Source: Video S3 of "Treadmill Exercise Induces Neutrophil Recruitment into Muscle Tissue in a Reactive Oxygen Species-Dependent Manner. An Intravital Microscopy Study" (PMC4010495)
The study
The authors run mice on a treadmill until fatigue, then image small vessels of the quadriceps in living, anaesthetised animals, and test whether reactive oxygen species have a role in how leukocytes behave there.

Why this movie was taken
It is the representative non-exercised control for the confocal imaging. The mouse is a LysM-eGFP C57Bl/6, whose eGFP (green) is used to mark neutrophils; the cells can look yellow where green and red signals combine. Vessels are red, stained by intravenous PE-coupled anti-PECAM-1 (CD31) antibody injected 2 minutes before imaging. The quadriceps was surgically exposed and a field with a postcapillary venule is shown in a single panel. Vessels chosen in the study were 30–40 µm wide. Recordings lasted 20 minutes and cells inside and outside venules were counted at 1-min intervals; whether this file covers the whole recording is not stated. No clock or scale bar.

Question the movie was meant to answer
In muscle of a mouse that has not exercised, where are the eGFP-labelled cells relative to the vessel, inside or outside, and how do they behave over the recording?

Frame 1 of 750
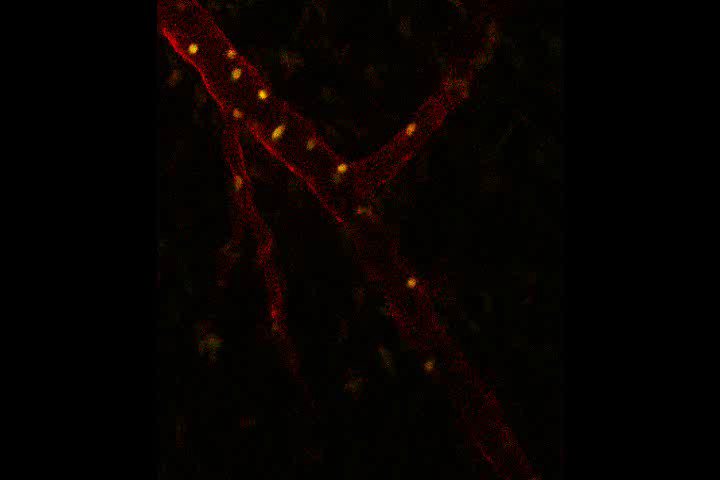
This is a postcapillary venule of resting quadriceps with its smaller branches, the segment where leukocytes usually leave the blood. In venules generally, P- and E-selectin let neutrophils tether and roll; chemokine signals then activate their integrins, and they arrest, crawl and may cross between endothelial cells, where PECAM-1 helps them through. Resting muscle normally gives little such signal, so most neutrophils should roll past or detach. This control sets that baseline, against which the study can test whether fatiguing exercise, perhaps through reactive oxygen species, promotes arrest and exit.

At the start, the venule already holds neutrophils: about a dozen compact eGFP-bright cells, nearly all within the anti-PECAM-1 outline and most numerous in the wide trunk. Several lie along the endothelium, and some are round while others are elongated. Antibody bound to their own PECAM-1 may add to their yellow look, but the dim bodies between vessels, which blood-borne antibody should hardly have reached yet, look just as yellow, so signal overlap or autofluorescence probably contributes. One bright cell sits at or just beyond the faint wall of the lower trunk, so its position is uncertain. The dim, irregular bodies are probably resident macrophages with weaker LysM activity, or autofluorescence, rather than emigrated neutrophils. A single frame cannot separate rolling, crawling and arrested cells, or show flow direction.

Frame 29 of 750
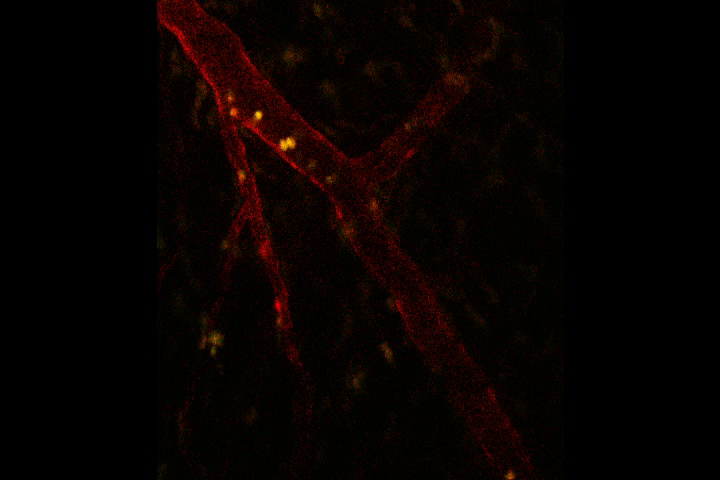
Most neutrophils are passing through the venule rather than settling, as expected if selectin bonds form and break in unstimulated muscle without strong integrin arrest. The bright cells along the trunk at the start have mostly been replaced by others, including a close pair against the wall. In each new scan the lower-trunk cells stand about two vessel widths nearer the wide upper trunk, so flow runs that way, although matching any one cell is still an inference. They look compact rather than streaked, so they are probably rolling, since freely flowing cells would rarely be caught this sharply.

Two cells behave differently: one at the mouth of the narrow side branch and one within that branch stay nearly in place, consistent with firm adhesion or slow crawling. No neutrophil is seen crossing the wall. The doubtful cell by the lower trunk soon disappeared, and the clearer anti-PECAM-1 outline now reaches its former position, so it was probably luminal. The dim bodies between vessels persist, supporting resident cells or autofluorescence. Changing focus makes the apparent fall in cell number unreliable.

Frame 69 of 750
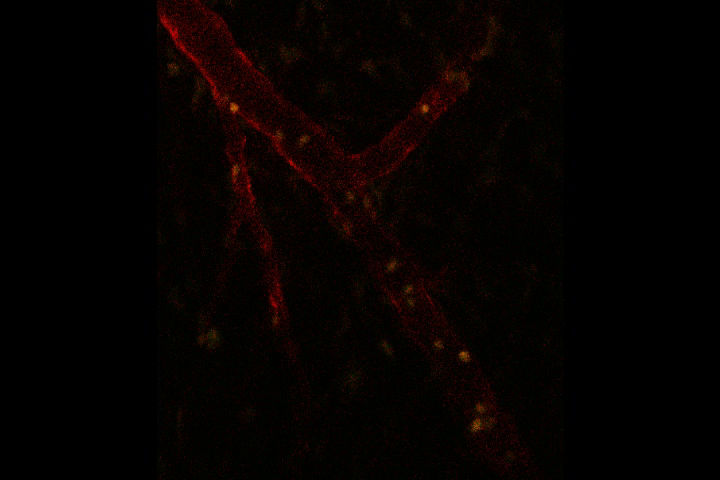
The venule still hands most neutrophils onward instead of retaining them. The close pair and the other bright cells in the upper trunk are gone, and successive new cells have occupied different positions along the trunk. Several now lie in its lower part, and one is in the broad side branch, so supply continues and the earlier fall in number was probably not a real decline. This fits brief selectin-dependent contacts, although individual paths remain unresolved.

The neutrophil at the mouth of the narrow branch has held its place throughout, and the one inside that branch has barely shifted, which strengthens the case for integrin-mediated adhesion. Slower or disturbed flow at the junction may help the first; close wall contact may help the second. Other cells appear in this branch progressively nearer the trunk and then vanish, as if draining into it, tentatively supporting the proposed flow direction.

No neutrophil is seen crossing the wall. The dim extravascular bodies stay put, and their fading accompanies a weaker vessel signal, probably a focus change.

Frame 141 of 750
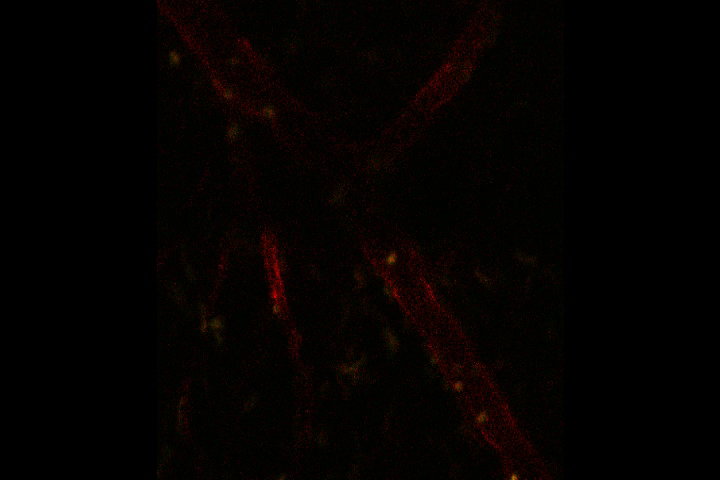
The venule receives neutrophils unevenly and its trunk still does not keep them. A wave of eGFP-bright cells filled the upper trunk, several pressed together at the junction with the broad branch, yet that cluster had soon dispersed. Upstream delivery probably comes in bursts, and brief bunching at a confluence can come from colliding rollers or slower local flow without lasting integrin arrest.

The narrow branch does keep some. The neutrophil at its mouth remains in place, supporting firm adhesion, and a dim cell farther along the branch also persists. Between them, bright cells first come and go, but from about frame 101 one neutrophil occupies the same spot in every new scan, dimming only as the whole field dims. That is too steady for rolling and fits integrin-mediated arrest, perhaps helped by the tight fit.

The compact body beside the upper trunk was outside from earlier in the movie, so it is not a newly emigrated cell, and no crossing is visible. The upper trunk's dimming, with clearer walls and luminal cells below, reflects tissue shift or focus, not vessel loss.

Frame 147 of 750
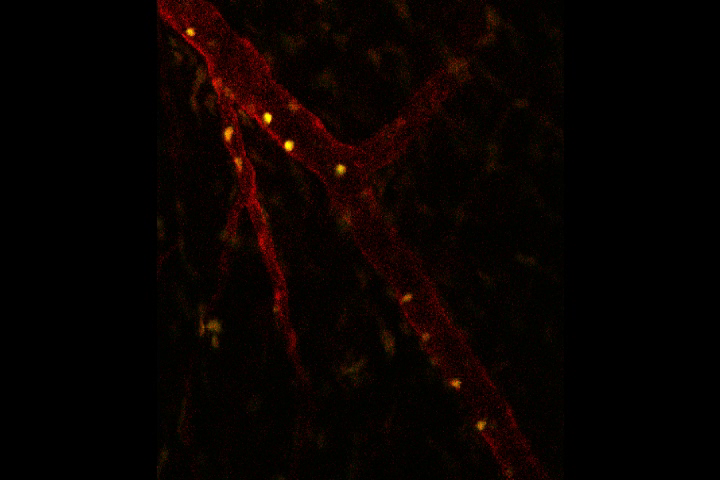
The venule still carries its neutrophils inside the lumen. As the focal plane returns, the anti-PECAM-1 outline becomes continuous through both junctions, confirming that the dark upper trunk was never a loss of vessel. Bright, round neutrophils lie within the upper trunk, two of them close to its wall, and none visibly spans the endothelium. They could have arrived or simply come back into focus, so this is not evidence of recruitment.

Two neutrophils in the lower trunk occupy almost their previous positions. They may be held by integrins or rolling slowly, but a single step cannot exclude replacement by similar cells. In the narrow branch, an elongated cell lies close to where a dimmer one was, consistent with adhesion or shaping by the small lumen. The cell at its mouth is dim but apparently still there.

The dim bodies between vessels that remain in view hold their places, as expected of resident cells or autofluorescence. The compact body outside the upper trunk has faded with the focus change, not visibly re-entered.

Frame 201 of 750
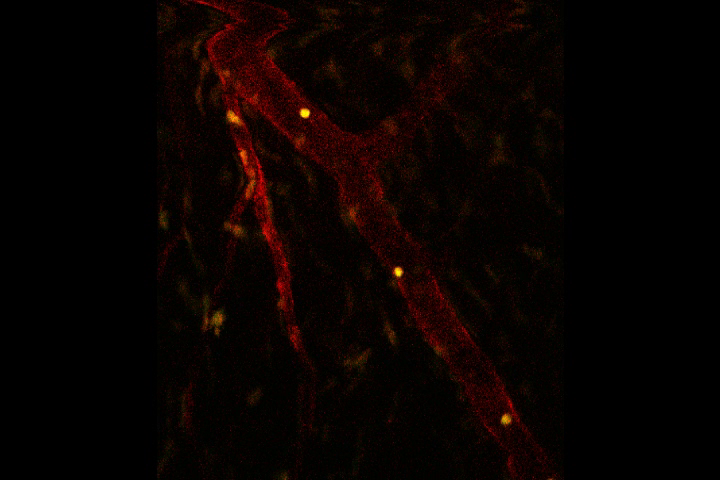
The trunk clears its neutrophils while a few stay held in the narrow branch, so retention here is local rather than general. The bright cells lining the trunk are gone partway through the interval, leaving it briefly almost empty before a sparse new set arrives. The two lower-trunk cells I thought might be integrin-held are among those lost, so rolling or brief arrest now fits them better.

In the narrow branch, two elongated neutrophils keep their order and roughly their places throughout, strengthening the case for firm adhesion there, probably aided by close wall contact. A third appears at the fork and then leaves as the cell nearer the trunk broadens. It may have bunched against that cell, but its path is unresolved. Another dim cell now lies near the fork.

No neutrophil visibly crosses the endothelium, and the dim body beside the trunk just past the junction stays put, like a resident cell. The sharp bend at the top is tissue motion during scanning, not vessel remodelling.

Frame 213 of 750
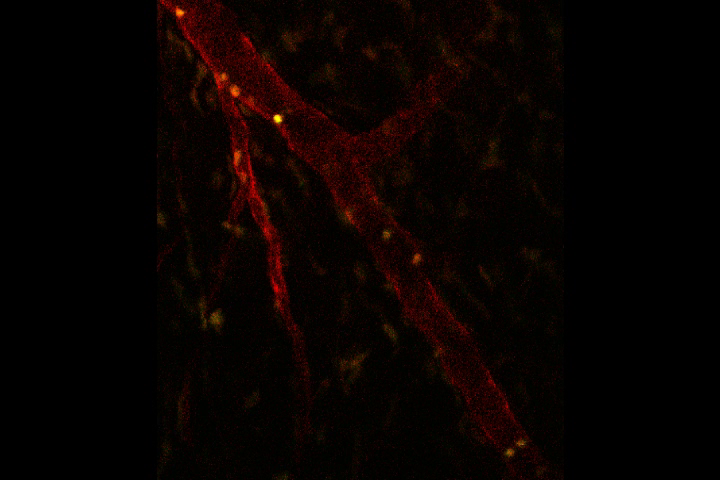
The trunk keeps moving neutrophils along while the narrow branch slowly gives one up. The three round cells in the trunk each advance about two vessel widths toward the upper trunk in the next scan, keeping their order while new cells follow from the far end; in the scan after that the foremost has left and the others have advanced again. Equal steps like these fit rolling under shared shear.

In the branch, the neutrophil nearest the trunk has moved to the branch's opening over successive scans, widening its gap from the elongated cell behind it, which stays put. It had held one place for many scans, as a firmly adherent cell would, so it has probably loosened its integrin bonds and now crawls or rolls slowly toward the trunk. The elongated cell still looks held. The cell at the fork has become indistinct, perhaps through focus.

A dim cell persists at the mouth. The bright neutrophil on the trunk wall just beyond it was probably at the junction one scan earlier, so its contact looks like passing rather than arrest. No crossing is visible, and the dim bodies outside the vessel remain. The sharp bend has gone, confirming tissue motion.

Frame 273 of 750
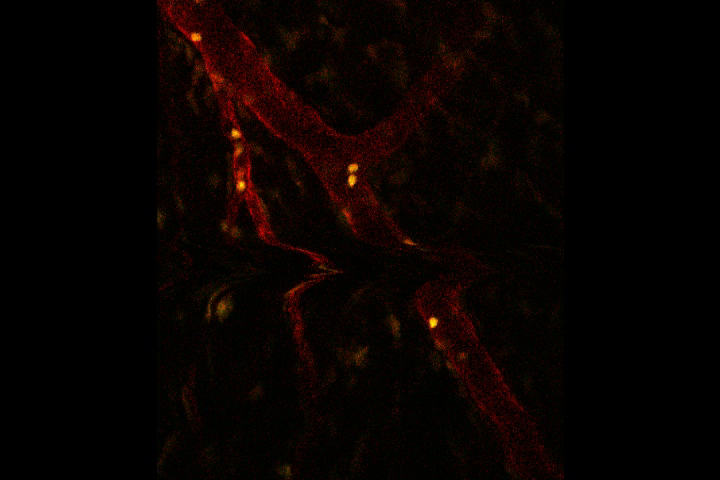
The narrow branch drains its neutrophils toward the trunk, at different speeds. The neutrophil at its opening has gone, consistent with release into the trunk. A new bright cell then appeared in the small tributary below the fork, and next two bright cells lay in the branch. One, overlapping the elongated resident, then took successive positions nearer the trunk, as if slowly rolling or crawling past it. The other has since held at the fork, probably by adhesion or tight fit. The elongated cell, still visible though dimmer, remains the better candidate for firm integrin-mediated arrest.

The trunk still clears its cells: the neutrophil on its wall beyond the mouth was soon lost, confirming brief contact, and the current pair at the broad junction are not evidently the pair seen there earlier. A dim signal at the lower trunk wall stays fixed, with a faint body just outside it, suggesting a perivascular resident rather than a crossing neutrophil. No exit is visible; the sharp vessel distortion is tissue motion during scanning.

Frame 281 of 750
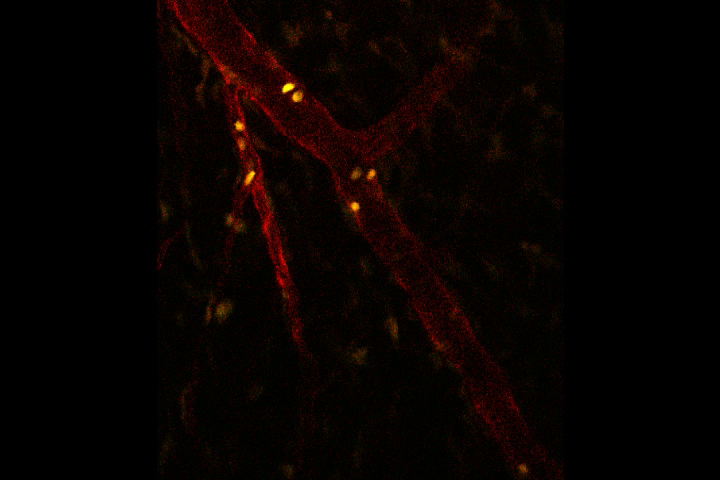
The narrow branch is holding its neutrophils while the trunk keeps exchanging its own. Measured against the fixed bodies beside the fork, the bright cell near the branch mouth and the dimmer elongated cell have not advanced; their small shared shift is tissue motion. The bright cell had already been in this place for several scans, so it has paused rather than kept rolling, perhaps through a firmer integrin bond or tight fit. The neutrophil at the fork also stays, but now looks stretched along the tributary, as expected of a cell deformed by narrow walls or flow, or partly by the scan distortion now gone.

In the trunk, the bright neutrophils on the upper and lower walls are no longer where they were. The pair at the broad junction has rolled about two vessel widths into the upper trunk, still side by side, and other cells have taken its place at the junction. A compact bright cell now sits at the fixed dim wall signal, with the faint body still outside it. It is probably a luminal arrival, though refocusing of a cell already there cannot be excluded. No crossing is visible.

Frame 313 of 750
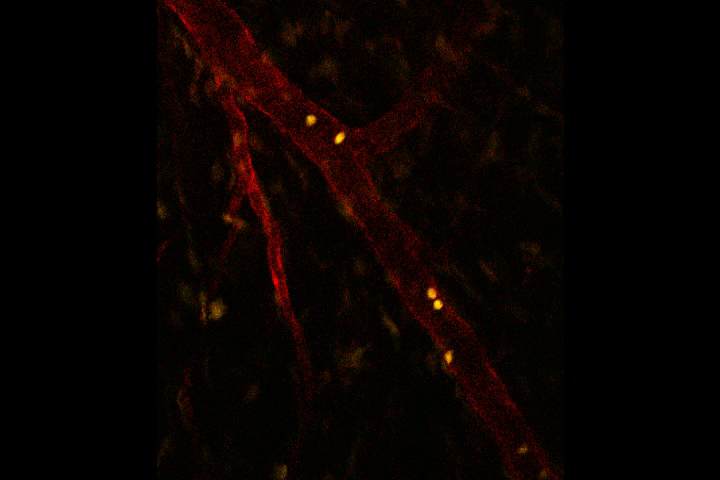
The narrow branch empties its bright neutrophils into the trunk, so their hold was temporary. The cell nearest the trunk reaches the branch's opening and is lost. The one at the fork rounds up, next appears about midway along the branch, and is gone by the end. This stepwise advance fits weakening adhesion and slow rolling or crawling with the flow. As they pass, the dim elongated cell edges the same way by only about half a cell length against the fixed bodies beside the fork, so it may be crawling very slowly.

The trunk replaces its cells several times. A close pair in the lower trunk is followed one scan later by two cells in the upper trunk, with another pair coming up behind, as expected of rollers heading for the upper trunk. One exception is new: a bright cell stops on the lower trunk wall, beside faint bodies outside it, and keeps its place in successive scans while others roll by. It is probably integrin-held and has not visibly crossed. The compact cell at the fixed wall signal left, supporting a brief luminal visit.

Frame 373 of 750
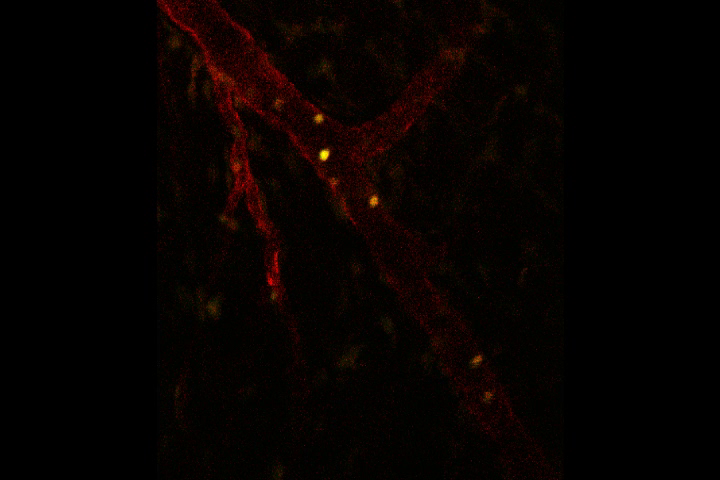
The venule releases its wall-held neutrophil and goes on passing the others through. The bright cell on the lower trunk wall is lost after about five scans in place, and a cell on the same side roughly two vessel widths downstream in the next scan may be it, rolling again. No new bright cell appears in the tissue beside it. If the file spans the full 20 minutes, the hold lasted about 40 s, enough to count as adherent by the study's 30-s rule, but it ended in detachment rather than exit.

Trunk supply comes in bursts: several round cells gather near the broad junction, the upper trunk then empties, and another loose group is there now. One thin streak across the trunk is probably a neutrophil in free flow, moving too fast for the scan to capture its shape. Its contrast with the compact cells supports slow rolling on the endothelium for most of them, presumably through selectins.

The narrow branch receives no clear new bright neutrophils. Its dim elongated cell has edged a little farther toward the trunk while the bodies outside stay fixed, favouring a slowly crawling cell over an arrested neutrophil or a stationary resident. No crossing is visible; the fading lower trunk and distal branch suggest a focus change.

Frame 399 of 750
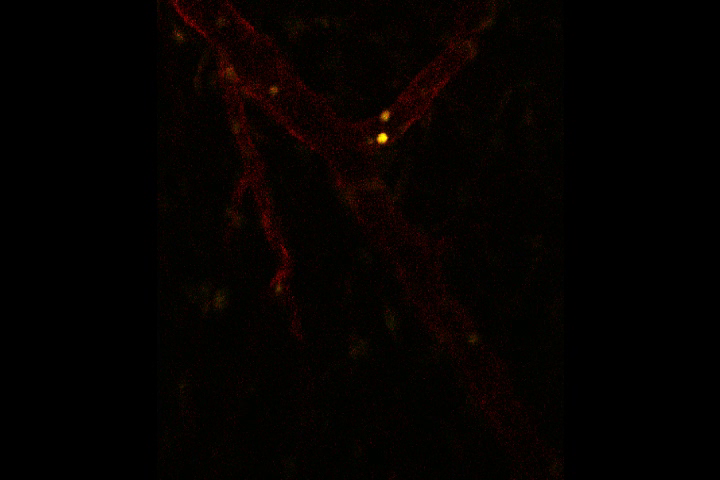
Neutrophils are rolling in from the broad branch and leaving by the upper trunk, so this feeder drains the same way as the lower trunk. A bright cell with a dimmer companion moved together from the junction up the upper trunk, keeping their spacing. A similar pair then came down the broad branch to the junction, where it now lies. Each step is only about one or two vessel widths, much slower than the streak crossing the upper trunk, probably a cell in free flow. Matched speeds within each pair suggest similar shear and selectin bonding without lasting integrin arrest.

Some adjacent frames repeat the same scan, so brief stillness alone is not evidence of adhesion.

The dim bodies in the tissue keep their places, still suggesting resident cells or autofluorescence. Within the narrow branch, the rear of the two dim cells has shifted toward the trunk by about half a cell length while the front one barely moved, so these are better read as slow crawlers than as fixed cells. No neutrophil visibly crosses the endothelium.

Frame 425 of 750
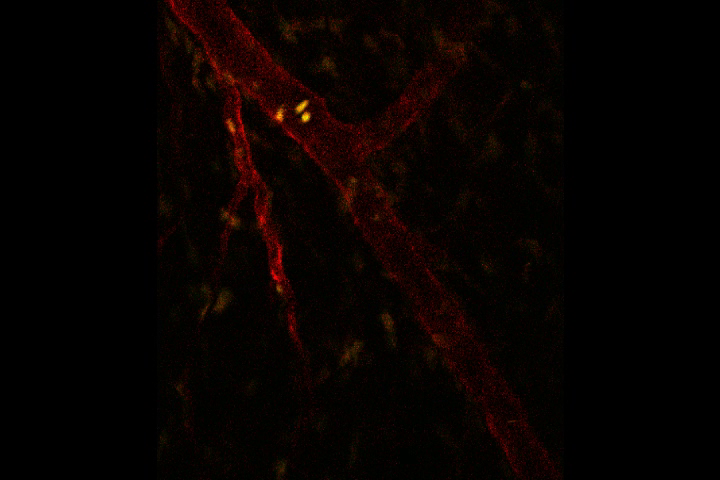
Neutrophils roll up the lower trunk too, so both large feeders are seen draining into the upper trunk. A loose trio, faint at first, takes successive positions along the lower trunk, just below the junction and then in the upper trunk, keeping roughly the same grouping and covering about two vessel widths per step. The pair at the broad junction probably went ahead of them, since a matching pair reached the upper trunk and then left.

Such steady, shared progress fits selectin-dependent rolling under similar shear; thin streaks elsewhere in the trunk are probably free-flowing cells. One of the trio now touches the wall, but this may be passing contact rather than integrin arrest.

No neutrophil crosses the endothelium. The extravascular bodies stand out because anti-PECAM-1 sharpens simultaneously, suggesting refocusing; those recognisable earlier keep their places, so this is not emigration. The two dim cells in the narrow branch also look brighter, but they have inched farther toward the trunk, the rear one by more than half a cell length.

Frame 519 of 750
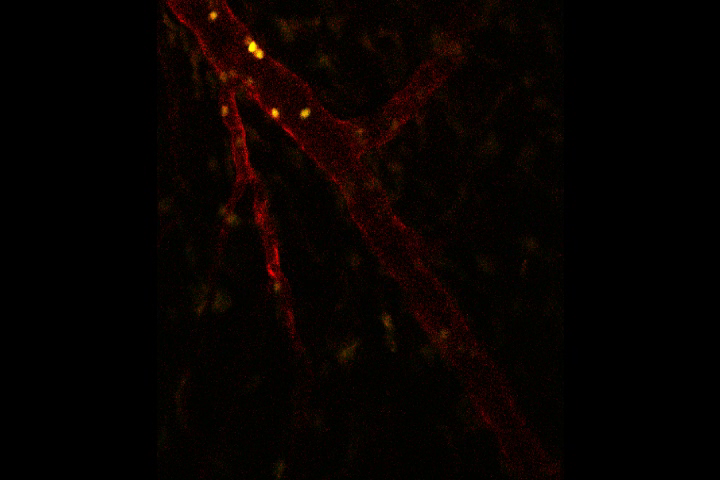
Neutrophils keep rolling through the venule in bursts, from all three feeders. The previous trio cleared the upper trunk, and new cells then appeared in the lower trunk, the broad branch and the narrow branch, where a bright pair squeezed past the dim elongated cell and was lost. Three cells later lined the lower trunk while another trio occupied the upper trunk; now the lower trunk is nearly empty and five bright cells lie in the upper trunk, consistent with onward transport. Round shapes and rapid turnover fit selectin-dependent rolling. One cell touches the wall where an earlier one did, but that site was empty between them, so this is not sustained arrest.

The dim elongated cell has crept about one more cell length toward the branch's mouth, roughly a hundred times slower than the rollers, and now looks rounder. The bodies beside the fork do not move, so this is not tissue shift. It hugs the wall on the side away from the trunk, and the images cannot say whether it lies on the luminal or the outer face. It could be a crawling neutrophil or a patrolling monocyte, which LysM-eGFP can label weakly, or a perivascular macrophage. No neutrophil visibly crosses the endothelium.

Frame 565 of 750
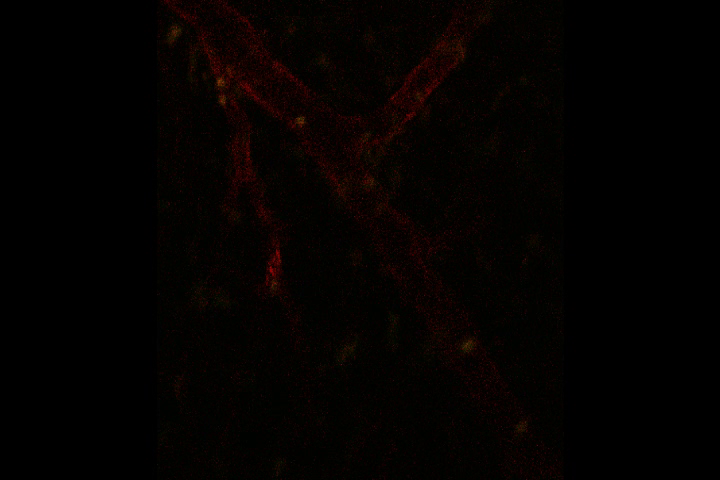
The upper trunk empties its burst of rolling neutrophils within a few steps, then receives a much thinner supply. The five bright cells give way to about three farther along, then none. A cell next appears in the broad branch, then at the junction, and then a pair lies in the upper trunk, fitting selectin-dependent rolling along the flow direction already established. Two more now occupy the lower trunk and another touches the trunk wall, too newly seen to call arrested. Both markers have dimmed together, so the fainter cells do not show lower LysM-eGFP expression.

The dim cell near the narrow branch's mouth has advanced about another half cell length, and the dim body at the opening has shifted a similar distance toward it, so the gap between them has closed by roughly a cell length. Because they move in opposite directions while bodies farther off stay fixed, a simple tissue shift cannot explain both. This strengthens the crawling interpretation, probably integrin-dependent if they are leukocytes inside the vessel.

The compact body outside the upper trunk reappears with no visible crossing, near where one was seen earlier, so refocusing is likelier than emigration.

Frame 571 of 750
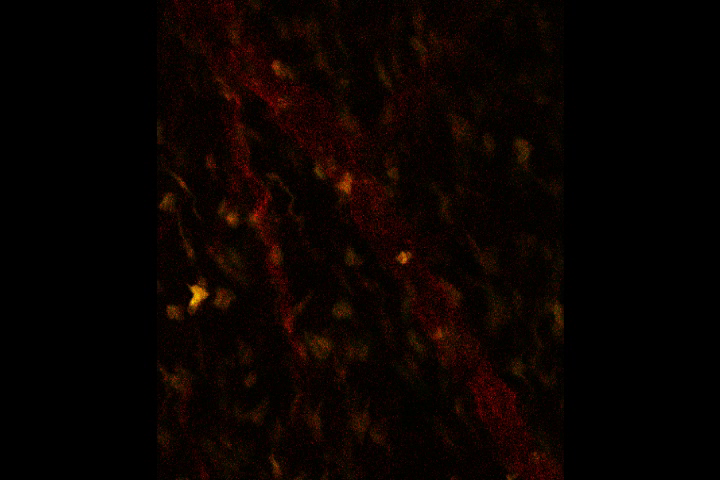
The tissue around the venule now appears full of eGFP-positive cells, but this is a population newly brought into view, not a wave of emigration. Until the change, one scan is simply repeated, so the cells' stillness says nothing about adhesion. Dozens of bodies then appear at once, far from any wall as well as near it, with no visible crossing. Emigrating neutrophils would be expected to start next to the venule.

The trunk and narrow branch follow nearly the same course, and dim bodies beside the narrow branch's fork are still in their old places, while the broad branch is almost lost, so this is the same site at another depth. Dim, rounded or irregular cells and thin strands fit interstitial macrophages, their processes or autofluorescence. The brightest, lobed cell lies well outside the narrow branch, where dim bodies have been visible since the start, so it is probably one of those long-standing cells brought into focus rather than a new arrival. Compact bright cells still overlie the trunk, but adhesion cannot be judged.

I would now read the earlier joint dimming as this transition beginning.

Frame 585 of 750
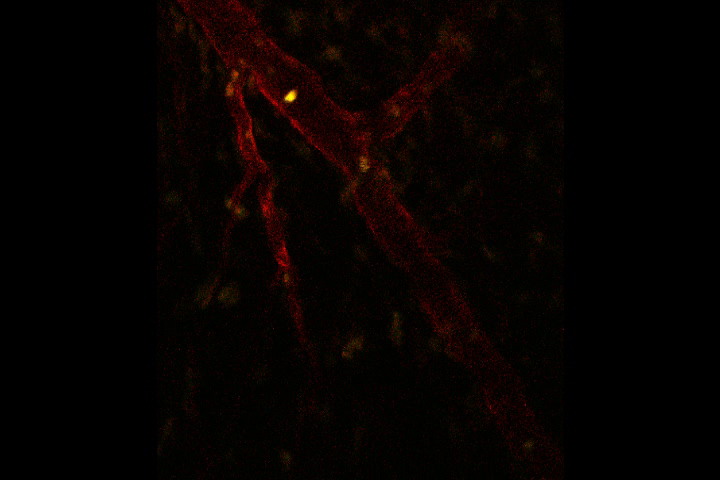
The neutrophils have not flooded the resting muscle: the crowded cells seen around the vessel belong to another depth. When anti-PECAM-1 again outlines the trunk, broad branch and narrow branch with its fork, most of those cells vanish together, too abruptly for migration or death. The bodies are probably interstitial macrophages or autofluorescent structures. In muscle generally, macrophages are plentiful in the connective tissue sheets, which this depth may include.

Rolling continues through the focus change. A bright cell over the lower trunk at the other depth is followed one scan later by one at the junction, and now by the bright neutrophil inside the upper trunk, near but not across the wall. The steps are equal, about two vessel widths each, so this is probably one neutrophil rolling downstream.

Two dim bodies now sit close together at the narrow branch's mouth, as expected if the crawling cell has reached its neighbour, though the last part of the approach was hidden by the focus change. No neutrophil visibly crosses the endothelium.

